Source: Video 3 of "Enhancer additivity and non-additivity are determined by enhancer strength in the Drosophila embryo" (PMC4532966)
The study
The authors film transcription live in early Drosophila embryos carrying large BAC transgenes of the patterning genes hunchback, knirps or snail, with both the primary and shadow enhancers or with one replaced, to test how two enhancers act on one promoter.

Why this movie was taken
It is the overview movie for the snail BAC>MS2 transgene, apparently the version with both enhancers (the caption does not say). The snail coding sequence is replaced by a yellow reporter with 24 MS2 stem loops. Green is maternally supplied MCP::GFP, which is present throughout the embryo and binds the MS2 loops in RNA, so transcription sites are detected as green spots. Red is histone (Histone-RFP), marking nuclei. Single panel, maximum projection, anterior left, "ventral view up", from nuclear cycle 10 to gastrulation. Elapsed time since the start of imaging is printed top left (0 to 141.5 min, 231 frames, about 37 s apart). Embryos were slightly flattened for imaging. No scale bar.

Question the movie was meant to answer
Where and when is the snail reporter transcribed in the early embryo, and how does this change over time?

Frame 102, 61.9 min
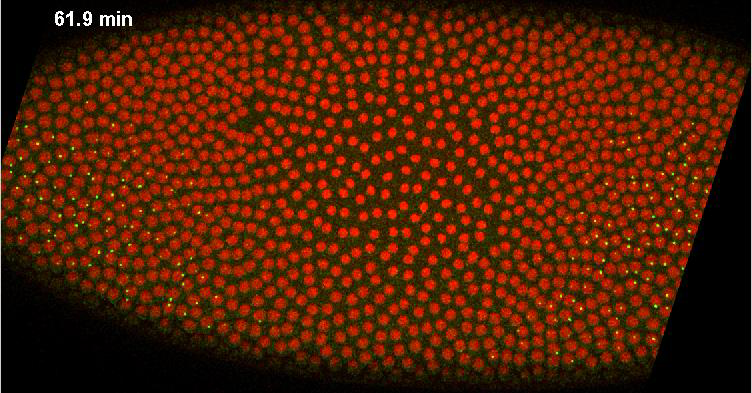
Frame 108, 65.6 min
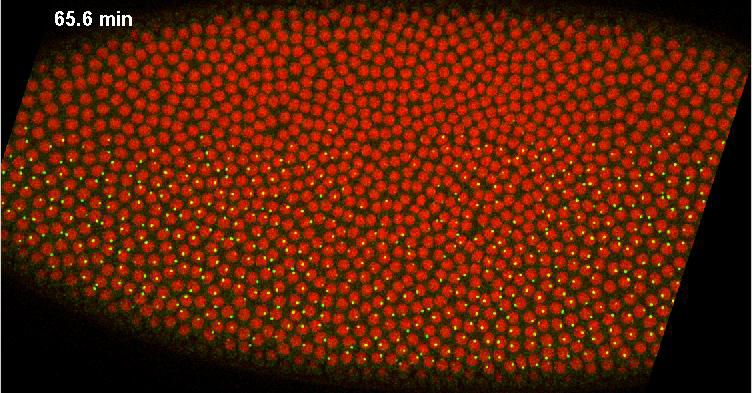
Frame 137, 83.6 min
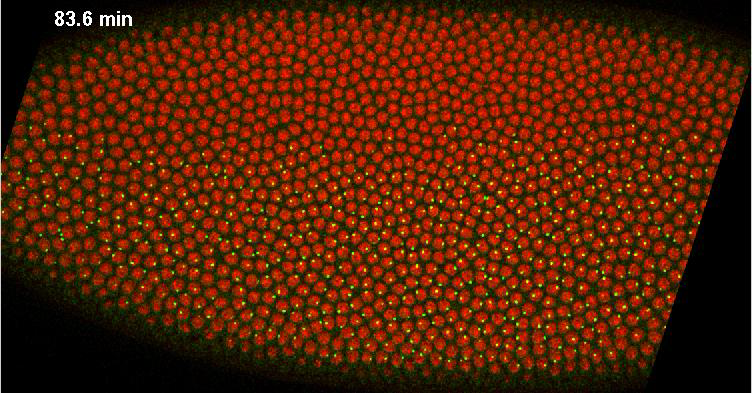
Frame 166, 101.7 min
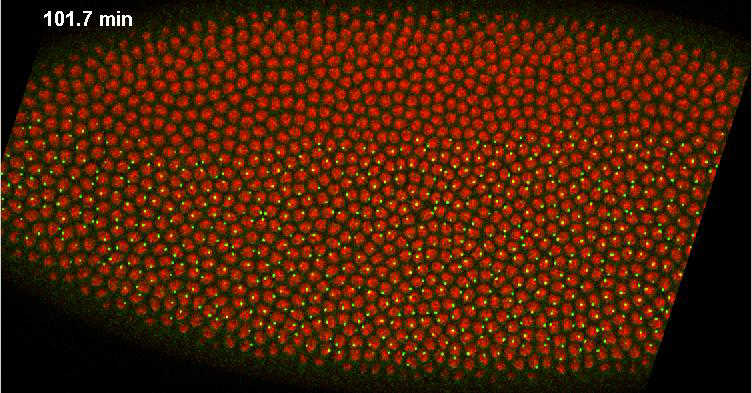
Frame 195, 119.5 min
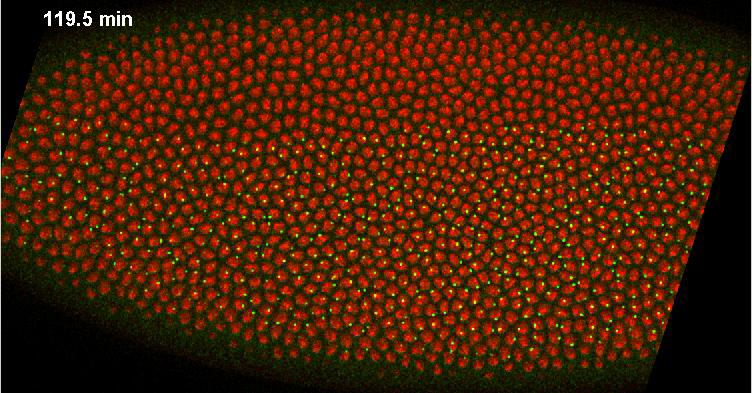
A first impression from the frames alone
Nuclei leave the surface at gastrulation in the same order that they left the last mitosis: anterior, posterior, then mid-embryo. Seen: in the last division anterior sisters part by 53.3 min, both ends by 53.9 min, and mid-embryo at about 57-58 min. Nearly 80 min later, nuclei thin out first toward the anterior (131-134 min), then toward the posterior, while mid-embryo nuclei still bridge the two strips at 137.3 and partly at 141.5 min. Inference: the 4-5 min difference in cycle 14 age may persist through cellularization and set when cells constrict or nuclei move basally, so the mitotic wave would leave a temporal imprint on the furrow. The match is only one of order. The middle lags by longer than the mitotic offset, so local mechanics, embryo curvature, or greater coverslip flattening at mid-embryo are serious alternatives.

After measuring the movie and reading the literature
Belly furrow opens in two places before joining
In two of two flattened fly embryos the ventral nuclei drop from view at an anterior and a posterior site before the stretch between them; one of the two does so after an almost simultaneous last division, so the order does not need the mitotic wave, and its cause is untested.

When a fly embryo gastrulates, belly cells constrict and fold inward and their nuclei sink from view. The first reader saw nuclei vanish near the anterior, then the posterior, then mid-embryo, as in the last division, and proposed that the division wave leaves a timing imprint on the furrow.

The cause could not be tested here. That needs embryos with an altered wave, unflattened embryos, or depth data, and none are in these movies.

The observation holds. In Video 3 mitosis 13 reaches the middle about 3 min after the ends. At gastrulation, after correcting for the embryo's roll, nuclear cover falls to half in 7 of 12 positions before the movie ends: anterior from 136.0 min, posterior from 137.8, and only one mid-embryo column by 140.9. The match of order is loose. The anterior and posterior sites divided within 0.2 min of each other, and the earliest-dividing column opened after the posterior one.

The correlation in Video 3 (0.75-0.82) cannot be read as cause: division time and distance from mid-embryo are nearly the same variable (rho -0.99). Video 1 separates them somewhat. There, division time varies by only 0.5 min along 10 furrow columns, yet opening spans 2.5-3.0 min. Two gaps again appear before joining, but posterior first. The last columns to open are not the last to divide. The association with division time is weak but positive (0.14-0.29), and the earliest-dividing interior column is among the first to open, so a small contribution is not excluded. Because Video 3 developed about 1.5 times slower, Video 1's lag scaled up would already put mid-embryo opening near or after the end of Video 3.

So the ends-first pattern, in 2 of 2 embryos, does not need the wave. What makes it is open. Embryos were flattened and imaged in stacks of about 10-11 micrometres, and shape-preserved embryos furrow mid-first (PMC9187723), close to the first reader's own refutation. I put mounting and viewing geometry at 0.45. My checks of it are mixed: dimmer sites open earlier in both embryos (0.48-0.58), but nuclear density does not predict opening in Video 3 (about -0.03) and sharpness is inconsistent. Video 1's posterior-first closing points to real tissue motion, so a regional programme stays at 0.35.

The source paper plots only transcription in all its figures and does not discuss furrow timing in what I read. The imprint is not supported; what remains is a low-interest, two-embryo case of furrow timing that varies along the axis.

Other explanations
1. Mitotic-wave imprint (0.12 as main cause). For: rho 0.75-0.82 in Video 3; last-dividing column x 395 is the one that does not open; mid lag at least about 3 min against a mitotic lag of about 3 min. In Video 1 rho is weakly positive (0.14-0.29), the fitted slope is positive (2.3-2.5), and the earliest-dividing interior column (x 585) is among the first to open. Against: collinear with position in Video 3 (-0.99); in Video 1 0.5 min of mitotic spread cannot give 2.5-3.0 min of furrow spread unless amplified five-fold; exceptions x 45 in Video 3 and x 235-335 in Video 1. Video 3 developed about 1.5 times slower (mitosis to gap 83-84 min against 54-57); scaling Video 1's lag predicts mid opening near or after the movie end with no wave term.

2. Intrinsic regional programme or tissue pull (0.35). For: in Video 1 opening runs posterior-first (rho with x -0.67 to -0.77; -0.47 to -0.68), and closing is posterior-first. Against: PMC9187723 reports uniform myosin accumulation and constriction along the axis; Video 3 is not posterior-first.

3. Pure drift, bleaching or splicing (0.05). Against: the gap order survives roll correction, flanking nuclei stay bright, no repeated frames.

Remaining probability is for mixtures.

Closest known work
PMC9187723 (opened, passages), nearest: in gel-embedded, shape-preserved embryos (n=6) the furrow forms first and deeper at mid-embryo and then spreads to the poles, with uniform myosin and constriction along the axis. Same event and staggered along the same axis; opposite order. It measures furrow depth, not nuclear loss, and not mitosis 13 in the passages read.
PMC3813724 (opened, passages): mitotic wavefronts move in from near both poles; same wave, no link to the furrow in the passages read.
PMC4846315 (opened, passages): gastrulation mechanics in the central 180 micrometres; no AP order in the passages read.
PMC3616919 (abstract only): syncytial divisions run in waves from the poles.
What is left as new: two-gap, ends-first nuclear loss in 2 of 2 flattened embryos. Eight searches returned no paper regressing furrow timing on mitosis 13.

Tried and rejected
Sliding minimum-cover window: rejected for anterior onset, it catches the sparse limb. Its printed x labels are wrong (overwritten variable); rows are in AP order as in a check. Fixed window: affected by embryo roll, repeated with roll correction. Extreme columns of Video 1 (x 85 and 635) lie beyond the furrow gap and were dropped; with them rho turns to -0.21 to -0.25. Phase correlation meant to show flow to the furrow found shared upward movement. Brightness, density and sharpness as depth proxies did not settle the flattening cause. I first called the finding an artefact of mounting; a check did not support that strongly enough. Video 2 rejected as a test.

